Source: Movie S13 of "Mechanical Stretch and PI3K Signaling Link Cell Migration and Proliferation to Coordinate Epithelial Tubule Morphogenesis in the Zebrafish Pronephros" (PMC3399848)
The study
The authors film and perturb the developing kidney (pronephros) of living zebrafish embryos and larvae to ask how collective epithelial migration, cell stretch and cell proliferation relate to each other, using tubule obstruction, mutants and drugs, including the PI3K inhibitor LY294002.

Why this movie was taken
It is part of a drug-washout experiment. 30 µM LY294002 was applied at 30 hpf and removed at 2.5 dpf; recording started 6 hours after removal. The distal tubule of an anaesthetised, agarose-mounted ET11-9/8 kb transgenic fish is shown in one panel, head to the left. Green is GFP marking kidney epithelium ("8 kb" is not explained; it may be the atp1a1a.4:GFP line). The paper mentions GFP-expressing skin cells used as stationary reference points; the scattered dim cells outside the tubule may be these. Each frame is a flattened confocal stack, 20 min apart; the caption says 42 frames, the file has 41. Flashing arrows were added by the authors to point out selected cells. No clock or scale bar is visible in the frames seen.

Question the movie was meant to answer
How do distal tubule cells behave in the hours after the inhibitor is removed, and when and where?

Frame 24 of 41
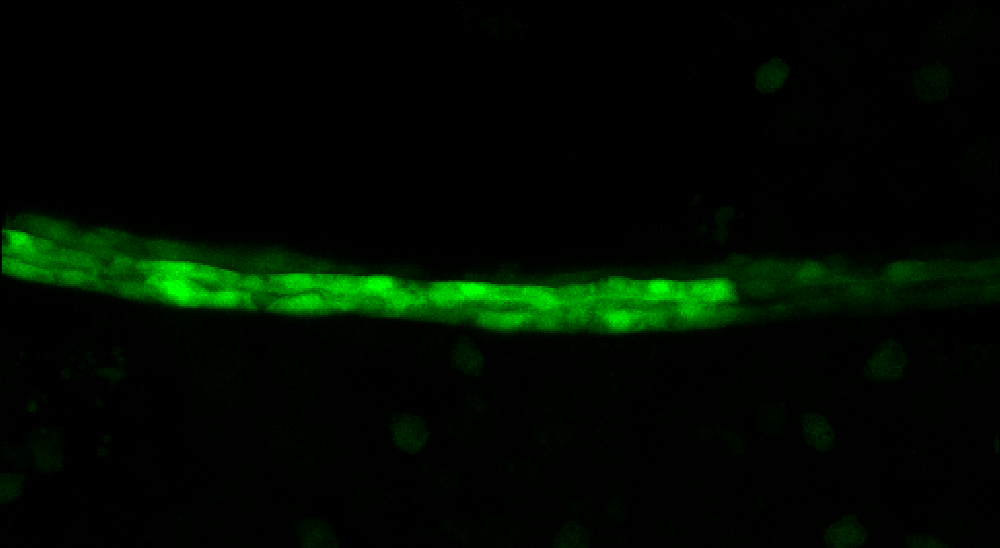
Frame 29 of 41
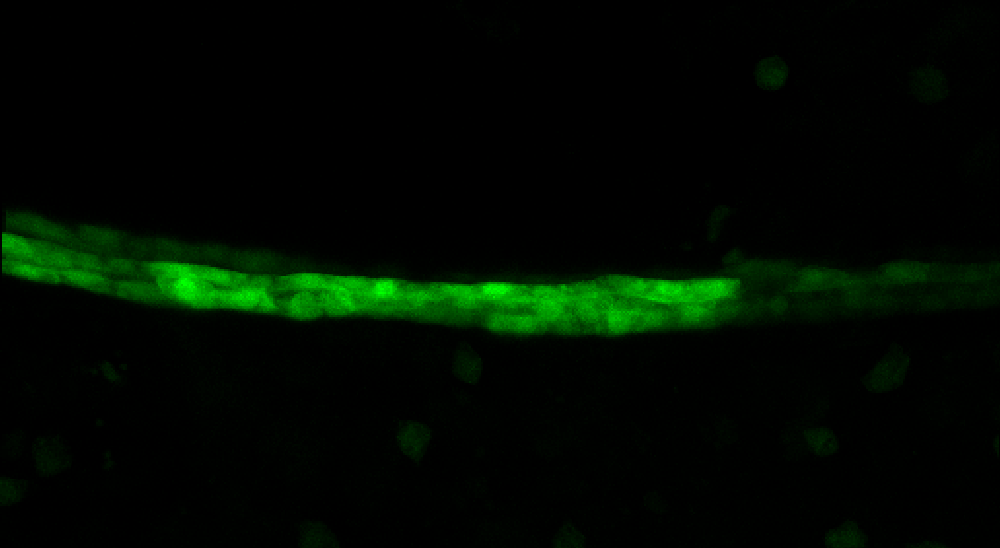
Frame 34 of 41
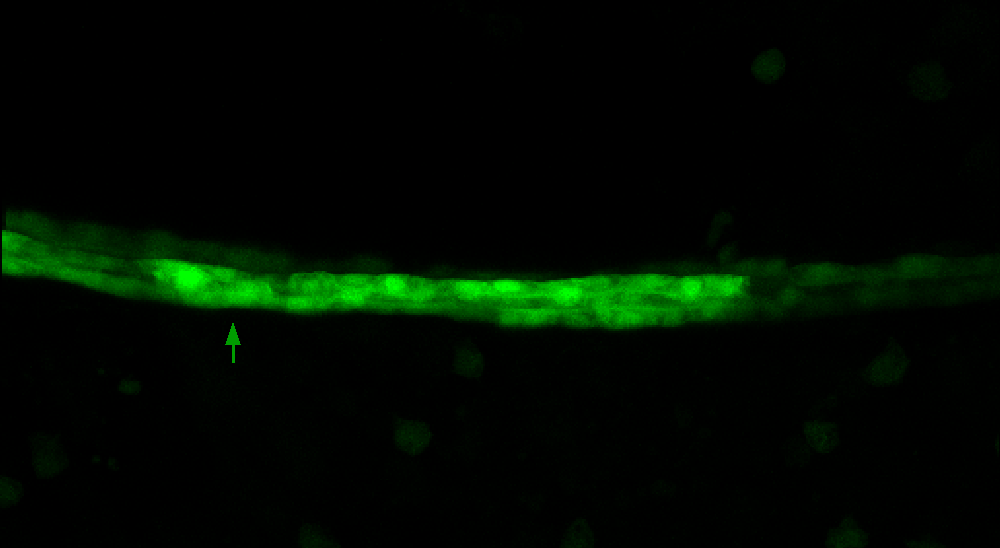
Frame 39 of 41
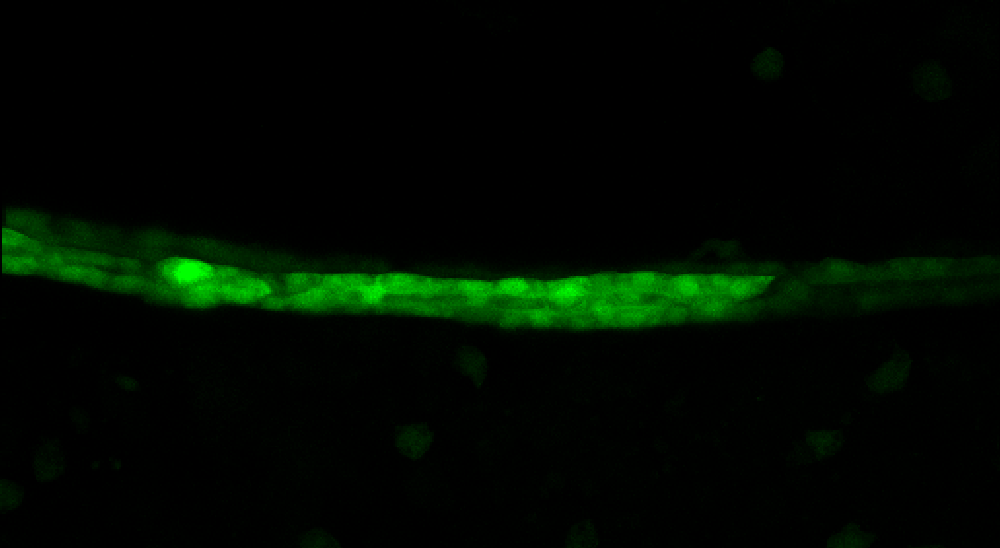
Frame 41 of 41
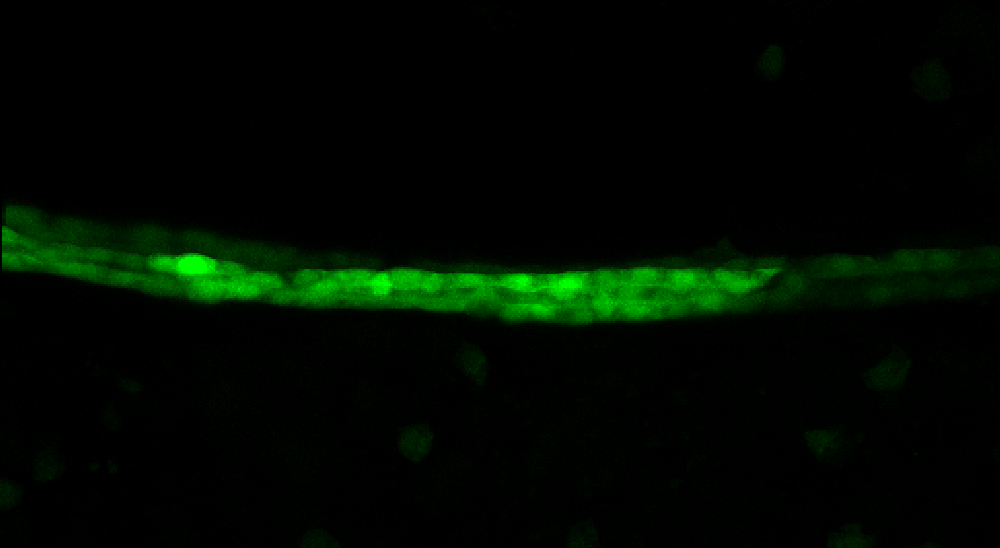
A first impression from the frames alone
The cord gives back its advance almost only from the rear, so the labelled segment lengthens after migration stops. Seen: against the skin cells, the headward end of the strongly labelled stretch keeps nearly all of its advance, while the edge of the end cell loses roughly half of its own (by-eye estimate). Bodies in between slip by intermediate amounts. Inference: the segment is strained between an anchored front and a yielding rear rather than recoiling as a block. Tailward traction may have been lost, the tail may be growing and pulling, or the added cells may let the tube relax. In untreated embryos migration draws out the distal cells, so lengthening after the headward motion ends is unexpected.

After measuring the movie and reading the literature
One kidney tubule slips back, front end least
About 14 hours after a growth-blocking drug was washed out, one kidney tubule in one filmed zebrafish stopped moving headward and slid back by about a quarter of its advance, least at its front end, while most of the visible length of the opposite tubule kept moving forward.

What could not be tested comes first: flow, lumen width and divisions by position were not measured, and the obstruction movies S10 and S11 were not opened. The cause below is inference from one fish.

After LY294002 washout, the near distal tubule in Movie S13 moved headward, slowed, and turned at about frame 24, roughly 13.7 h after washout. The first reader saw it give back its advance almost only from the rear, so that the segment lengthened.

The turn is real: 17 of 17 windows along the near tubule go tailward by 3-37 px from frame 24 to 41, while the skin median moves about 2 px after frame 25. The headward end holds, returning about 9 of 87 px. The gradient is not supported. Over 14 ridges the slope is not significant (p=0.19), and over 11 ridges behind the front the return is flat, 22 +/- 6 px. The 'half' lost at the rear ranges from 22 to 41% with the threshold, partly because a thin spike reforms on the end cell. Lengthening is 2-3%, near tracking error. Some numbers lean the other way: the fraction returned is higher at the end cell and in the duct in a check, and local skin drift would shift the profile slightly towards the reader.

The most useful control is in the same frames. In the far tubule 17 of 17 windows at x=80-720 go on headward by 18-48 px, 12 of them with every step well matched. This argues against drift, tail growth and failing health as main causes, and against washout alone. It does not cover the rear: right of x=780 the two dim lines cannot be told apart, and cells there slip tailward.

The source paper already shows this kind of event. An obstructed tubule reverses beside its forward-moving partner (Fig 4I,J), and the model has cells re-space and reverse when flow stops. The early reversal after washout is reported as unexplained; in S12 it appears in both tubules. Fig S7C stops at 12 h, so the late turn is not plotted, and S13 is cited only for divisions. S1, S3 and S4 show no return by eye; S12 ends too soon.

I infer a one-sided loss of headward drive, most simply transient obstruction or flow loss, followed by re-spacing (about 50%). Pushing by cells added mid-segment is the main rival (about 25%); the order of turning fits it, though not cleanly. I rate this a new case of a known kind, of modest interest.

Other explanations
(1) Push from cells added mid-segment in the near tubule, about 25%. For: ridges at x=549-623 turn first; the paper reports more divisions after washout. Against: the far tubule had the same washout and kept going; one duct ridge (x=793) turns at frame 24, before the end cell. Test not run: division count by position.
(2) Anchored front with graded stretching to a yielding rear (the reader's view), about 12%. For: the front stays; fraction returned is higher in the end cell and duct; local skin correction moves the numbers this way. Against: no significant gradient (p=0.19, 14 ridges).
(3) Tail growth or pull from the rear, about 5%. For: dim cells at x=793 also return 29 px. Against: 17 of 17 far windows at x=80-720 advance; most duct ridges turn last.
(4) Drift, skin growth, focus or mounting shift, about 3%. Against: opposite motion of two tubules in the same frames; skin moves a few px.
(5) General decline of the mounted fish, about 3%. Against: far tubule still migrating.
(6) Same process as the early reversal in S12, about 2%. Against: that is early and seen in both tubules.

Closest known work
PMC3399848 (source, opened): nearest. Same: one tubule reverses beside a forward-moving partner during transient obstruction. Different: no LY294002 washout, no turn at 13-14 h, no position profile. What is left as new is only the late, apparently one-sided turn in S13 and its flat profile behind a held front. PMC5069491 (opened by keyword passages): tailward pull and stretch of the tubule by the distal-late segment before 24 hpf; an earlier developmental pull, not a return. PMC9322613 and PMC9455417: seen in search only, migration after injury. The source's reference 12 on collective migration was not found in this collection. Searches for reversal or recoil gave no closer title.

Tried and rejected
Frame-by-frame window tracking on a straightened strip gave smaller returns (0-28 px) than the kymograph shows, probably from peak locking; replaced by 3-frame steps, ridge linking and a bright-core tracker. First skin centroid tracking locked on to the tubule for some cells; redone with blobs. Edge threshold 0.2 failed. The first far-tubule kymograph was contaminated by the near tubule. The second agreed on the left (about -25 to -35 px at x=100-180 and 300), but two windows (x=220 and 260) had mismatched steps and x=60 ran into the border. Redone from the outermost band. The first version of this report gave the far range as 22-48 px; the smallest window is 18 px, corrected here. It also said drift and tail growth were ruled out; narrowed here to argued against.

